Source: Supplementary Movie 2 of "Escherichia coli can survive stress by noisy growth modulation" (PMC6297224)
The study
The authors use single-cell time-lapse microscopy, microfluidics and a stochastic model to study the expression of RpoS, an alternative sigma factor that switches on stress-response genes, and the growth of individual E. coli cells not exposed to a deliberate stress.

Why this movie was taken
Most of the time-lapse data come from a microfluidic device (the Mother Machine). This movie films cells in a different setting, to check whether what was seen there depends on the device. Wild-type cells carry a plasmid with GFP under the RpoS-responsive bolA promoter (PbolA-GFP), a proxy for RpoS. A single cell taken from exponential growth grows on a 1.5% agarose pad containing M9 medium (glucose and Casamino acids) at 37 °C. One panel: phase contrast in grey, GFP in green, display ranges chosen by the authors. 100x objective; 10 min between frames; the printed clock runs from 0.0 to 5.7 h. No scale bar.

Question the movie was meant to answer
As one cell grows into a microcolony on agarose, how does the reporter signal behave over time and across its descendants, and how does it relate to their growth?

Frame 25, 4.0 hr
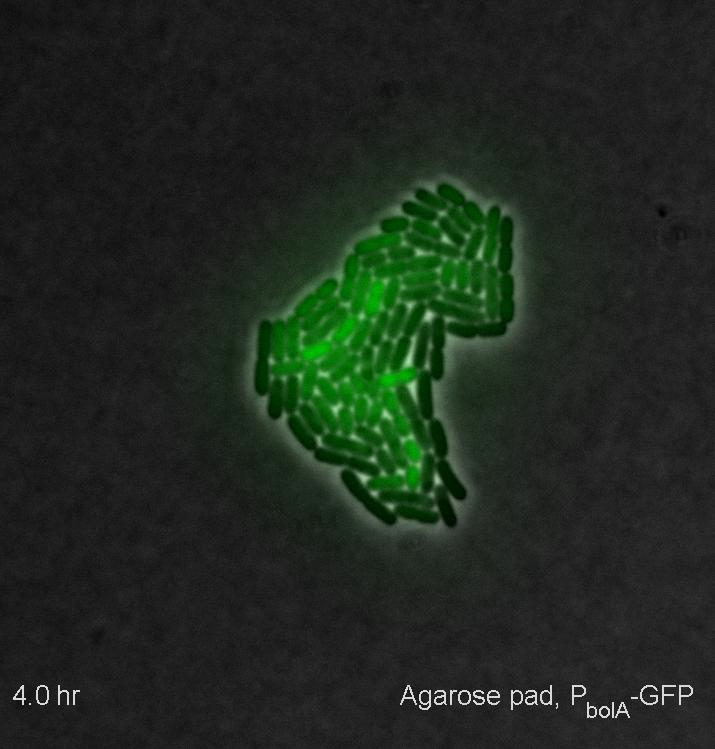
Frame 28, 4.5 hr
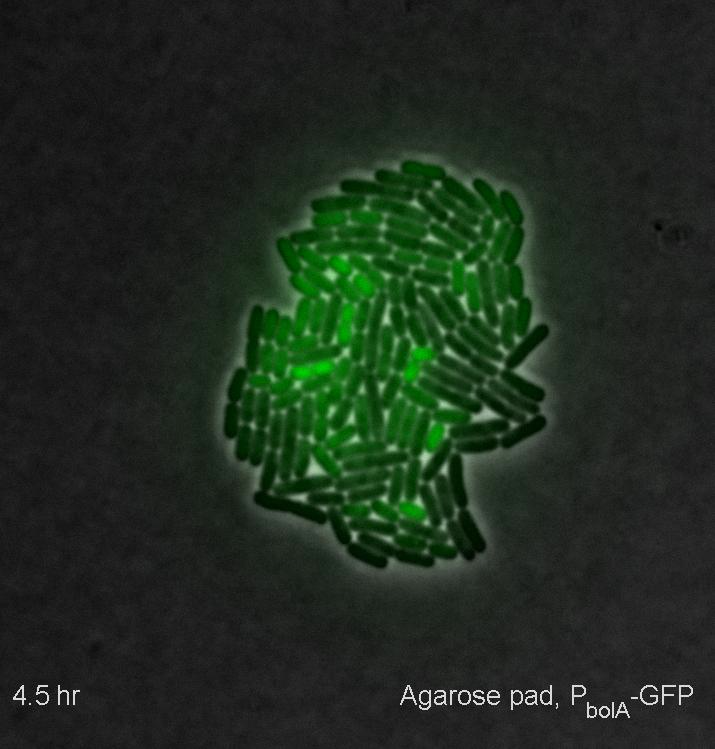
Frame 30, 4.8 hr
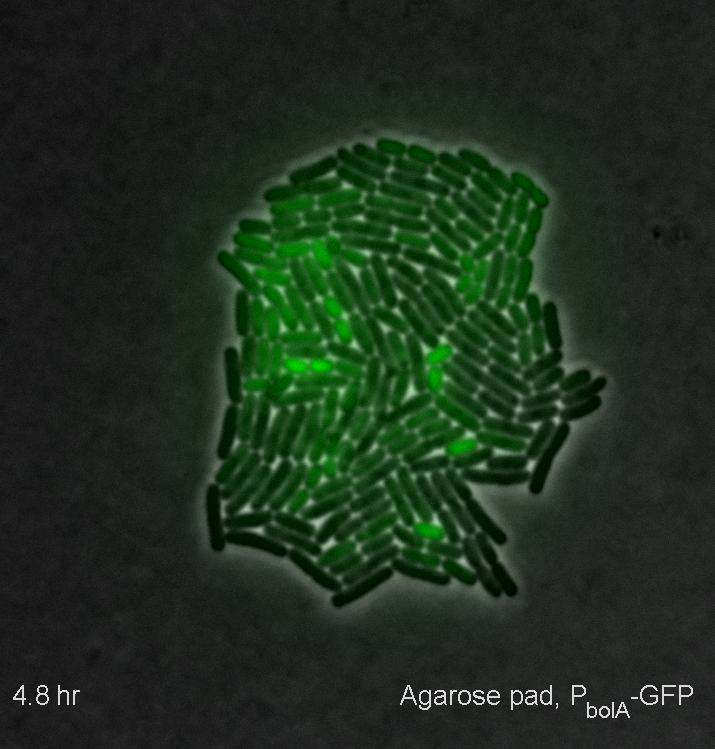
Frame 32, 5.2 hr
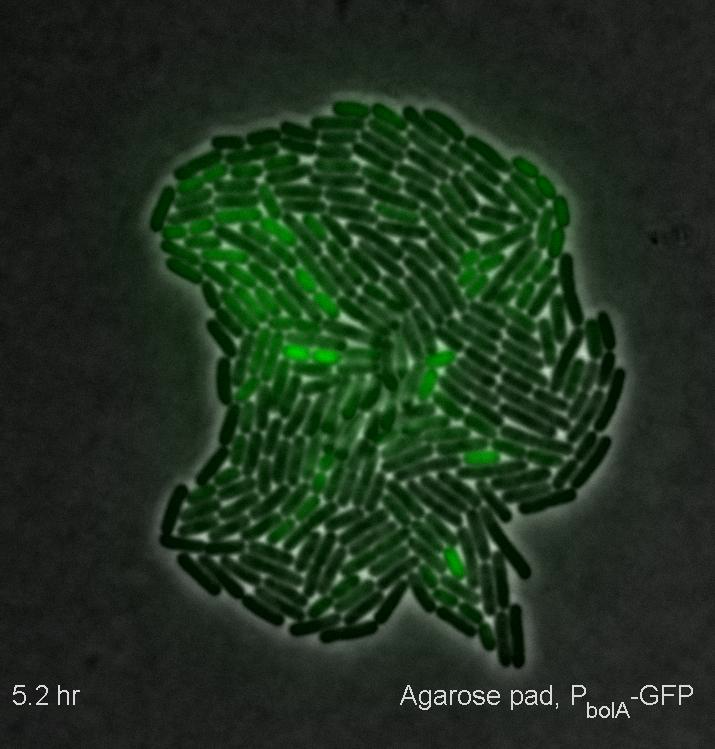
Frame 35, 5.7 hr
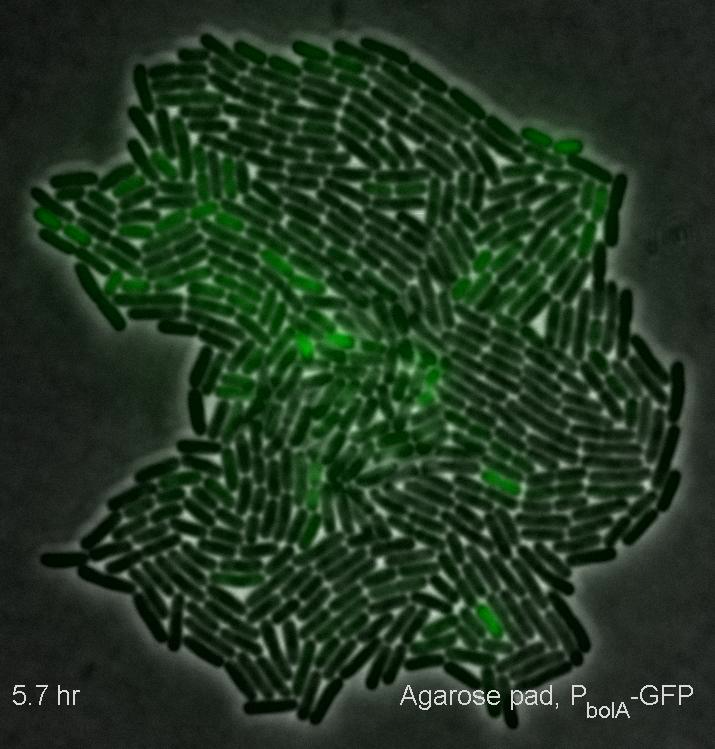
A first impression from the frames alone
Two bright short cells pause division for nearly two hours, then grow and fade without dividing. Both sisters keep high PbolA-GFP and hardly lengthen while dim neighbours divide repeatedly. From about 5.0-5.2 h they elongate and lose signal in rough proportion to their lengthening, still undivided. This separates a hold phase, in which some GFP supply probably offsets slight growth, from an exit phase of nearly pure dilution. The sisters leave at different rates although they were born together, so exit timing is not simply inherited. The frames show signal and length; that RpoS activity fell before growth resumed, or after, is inference. The pattern resembles a reversible slow-growth state in unstressed cells.

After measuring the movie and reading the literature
Two bright sister bacteria grow slowly throughout
Two glowing sister bacteria did not divide for two hours, but neither paused: both lengthened from the start at about a third of the colony's rate, and what changed near five hours was that their glow stopped being replenished.

No test of cause is possible here: there is no rpoS deletion, constitutive reporter or raw data, and everything below rests on two cells in one colony.

The two bright sisters are genuine. Their parent split between frames 22 and 23, and both daughters remain recognisable to the last frame without dividing. In those two hours the colony area grows 7.2-fold.

The pause in growth is not supported in either cell. Both lengthen from the start: 20.5 to 30.8 px and 20.2 to 30.2 px by 4.8 h, then to 41.2 and 38.2 px. That is 0.36 and 0.32 per hour, about a third of the colony's rate. A rise in rate at frames 30-32 is absent in 2 of 2 cells, and the same test finds a simulated hold-then-grow every time. One result leans the other way: by two of three length measures the lower cell nearly stalls over frames 28-31, and its phase length then steps up at 32. A short stall there is possible. Newborns this small and slow need about two hours to double, so a separate block on division is not required.

What changes is the reporter. Brightness holds while the cells lengthen, so total signal rises; from 4.8 h in the upper cell and 5.2 h in the lower it levels or falls. The first reader's account of supply offsetting dilution fits. 'Nearly pure dilution' fits only the lower cell; the upper loses more, which may be bleaching, lost glare or focus. The colony as a whole dims from frame 24, so a private exit is not established, and that RpoS fell is inference.

In the CellASIC movie, one group of four bright cells also stays undivided for about two hours; one then divides, and none has faded by the last frame examined. Slow division repeats; the fade does not.

The paper already has this. Supplementary Fig. 5a arrows the parent at 3 h and these sisters at 4 and 5 h, as a lineage growing slower than its neighbours with high RpoS expression. Supplementary Fig. 4 plots multi-hour division gaps with later recovery, and Fig. 4 compares durations of slow growth with the rpoS deletion. Drift of reporter level between sisters is known for other promoters, in PMC7932692. What is left is a small difference between two sisters' fades, too thin to pursue from this file.

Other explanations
1. Hold, then resumed growth in both cells (first reader): against, no significant upward rate change in 0 of 2 cells, with a test that finds the simulated case. A brief stall in the lower cell alone, frames 28-31, is seen by two length measures and not by a third. About 5% for both cells, 15% for the lower alone.
2. Colony-wide fall in reporter supply instead of a private exit: for, colony median green falls from frame 24 and growth of total green slows from 0.92/h to 0.44/h. The sisters fade about an hour later. About 35% as the main driver.
3. Bleaching, lost glare from neighbours, or focus: for, the upper cell loses more than dilution allows; local green background falls 54 to 39 around it, frames 30-35; the paper's equation has a degradation-and-bleaching term. Against: total rose earlier under the same imaging. Probably contributes, unlikely to be the whole fade.
4. Missed division or swapped identity: against, isolated bright cells in all 13 frames, no septum in phase; arrows in Supplementary Fig. 5a agree at 3, 4 and 5 h. Under 3%.
5. Plasmid-copy noise with slow growth from another cause: untested here; paper reports consistent behaviour of a chromosomal reporter. About 10%.

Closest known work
PMC6297224 (source; opened in passages, all four main figures, Supplementary Figs 4 and 5): the same two cells arrowed and the same state, with reversible multi-hour slow growth and long division gaps plotted in Mother Machine cells. It does not plot these sisters or compare their fade.
PMC7932692 (eLife 2021; opened, passages): E. coli sisters followed from birth; mean fluorescence starts equal and diverges within about two cell cycles while growth and cycle time stay alike for longer. Same: reporter levels drift apart in sisters. Differs: lac and lambda-Pr promoters, not RpoS; sister-trapping microfluidic device.
PMC2377270 (not opened; abstract): GFP dilution used to follow division; generic.
Left as new: only a small difference in fade between two sisters, n = 1 pair.

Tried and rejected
A first colony mask from dark phase pixels jumped from frame to frame and was replaced by a local-variance mask. Gap-to-gap length failed in several frames. A phase threshold of 35 failed at some frames in both cells; a threshold of 25 agrees with the main result. Lengths of the centre bright pair fail at frames 28-29, and the colony centre becomes multilayered from about frame 31, so the other bright pairs are not used as controls. Hand endpoints on dim neighbours gave 0.72/h (one daughter, frames 26-31) and 0.19/h (its parent, three frames before division); too rough, and the second runs against the contrast, so colony area is the reference and there is no single-cell growth control. Three background choices for total signal all give a rise, then flat or falling. My first draft said no upward break by either length measure; the free-break fit of the lower cell's phase length does bend upward at frame 25, now reported.

